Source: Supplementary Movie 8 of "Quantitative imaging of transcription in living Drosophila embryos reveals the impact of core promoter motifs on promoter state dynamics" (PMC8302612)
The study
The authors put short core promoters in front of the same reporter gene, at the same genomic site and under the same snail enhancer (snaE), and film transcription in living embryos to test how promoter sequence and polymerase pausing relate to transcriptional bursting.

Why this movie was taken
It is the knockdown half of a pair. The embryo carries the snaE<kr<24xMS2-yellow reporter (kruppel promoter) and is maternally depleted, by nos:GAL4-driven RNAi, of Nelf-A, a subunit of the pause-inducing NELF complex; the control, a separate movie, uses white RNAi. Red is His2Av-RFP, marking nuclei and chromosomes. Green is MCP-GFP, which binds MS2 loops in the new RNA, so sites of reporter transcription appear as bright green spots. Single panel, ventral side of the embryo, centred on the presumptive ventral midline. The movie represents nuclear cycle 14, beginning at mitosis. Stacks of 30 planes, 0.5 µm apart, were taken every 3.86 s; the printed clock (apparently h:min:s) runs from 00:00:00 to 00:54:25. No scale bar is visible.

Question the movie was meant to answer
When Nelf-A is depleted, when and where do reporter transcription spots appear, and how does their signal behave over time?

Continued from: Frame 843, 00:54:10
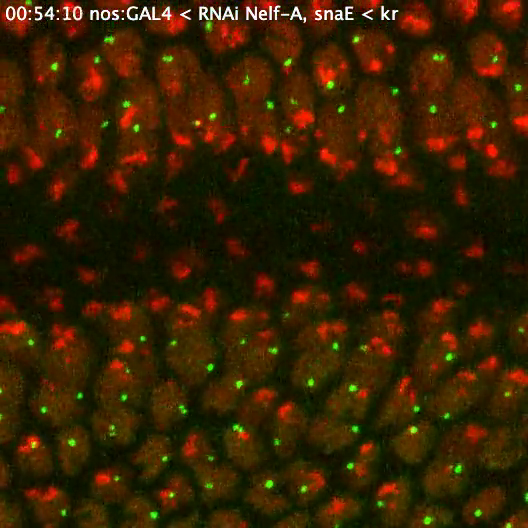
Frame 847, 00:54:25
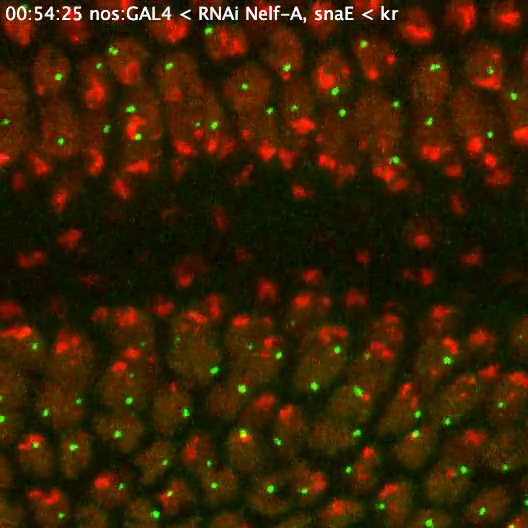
The embryo is pulling its ventral furrow inward. The two flanks draw closer in just 15 s, by roughly a tenth of a nuclear width, because one flank moves toward the sunken band while the opposite flank moves away from it more slowly. Apical constriction of the mesoderm is probably tugging on its neighbours. Several small His2Av-RFP caps inside the band fade or vanish, so more nuclei are probably dropping below the imaged depth.

Flanking nuclei mostly keep their MCP-GFP spots, while some already faint ones beside the band dim further, consistent with spreading descent rather than promoter shutdown. One nucleus well away from the band gains a spot within seconds, and it is weaker by the end; a burst or vertical motion could explain this.

The movie ends here with transcription still active. With Nelf-A depleted, the kruppel promoter supported scattered onset, near-complete recruitment and fluctuating output until gastrulation. Whether NELF loss altered that timing or bursting still requires the white RNAi control.

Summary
In the ventral fly blastoderm, Dorsal and Twist normally drive the snail enhancer, which here activates a kruppel-promoter reporter in nuclei maternally depleted of Nelf-A. Chromosomes began condensed and without MCP-GFP spots. Anaphase then crossed the field as a wave and was nearly complete by 00:02:42, each nucleus separating in about 15–30 s; the recording probably skips some seconds just before that time. Daughters swelled and their chromatin decondensed from about 00:02:45–00:03:13, in the same order, while the stretched nuclear layer recoiled. Transcription returned nucleus by nucleus: the first spot appeared by 00:05:31, seven nuclei were active at 00:08:37, roughly 50 at 00:15:26 and about nine-tenths by 00:25:44. Most genes then stayed on with fluctuating output, as expected if polymerase loading varies, and almost every nucleus was active by 00:33:42. From about 00:48 the layer began sliding, and from about 00:50 midline nuclei sank below the imaged depth as the ventral furrow formed, probably through apical constriction. Their spots disappeared with them, while flanking nuclei kept transcribing to the end at 00:54:25.

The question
The movie answers clearly when and where spots appear, and partly how they behave. None is visible through mitosis (00:00:00–00:02:42) or early decondensation (to 00:04:30). Onset is scattered from 00:05:31; nuclei switch on all over the field, with no consistent lag from one side to the other (00:15:26, 00:20:27), until spots fill it (00:28:49, 00:33:42). Individual spots brighten over one to a few minutes, persist, fluctuate, and sometimes vanish for one to three minutes before returning. Late loss in the midline band (00:54:10) is best explained by sinking. In the single white RNAi movie, half the nuclei are active by about 12 min and nine-tenths by about 20 min, against about 16 and 26 min here. That fits slower activation after Nelf-A loss, and other work found maternal NELF needed for reporter activation in fly embryos (PMC2901382). But the control also starts its furrow about 8 min earlier, near 43 min, so this embryo may simply develop more slowly. One movie of each kind cannot separate these, and burst parameters need calibrated traces.

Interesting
First, neighbouring nuclei switched on many minutes apart, mostly between about 10 and 25 min and some only after 00:28:49, although anaphase varied by about three minutes. Onset showed no trend across the field, so a slow, chance promoter step could set the wait; I am fairly confident of the spread, less of its cause. Timing onset from each nucleus's anaphase, with Dorsal and Twist levels measured, would test this.

Second, single spots became doublets that parted and rejoined (00:15:26, 00:27:47). They are probably sister chromatids, with moderate confidence. Labelling the locus DNA and replication together would test this, and would show whether sisters burst independently, which merged spots would hide.

Third, the last sister pair to divide left chromatin fragments between its daughters (00:04:30), stayed small and compact, and activated late in one sister; the other was gone from view by 00:28:49. Faulty segregation followed by nuclear fallout is plausible, but one case gives low confidence and no link to Nelf-A. Counting lagging fragments in both genotypes and imaging deeper would test it.

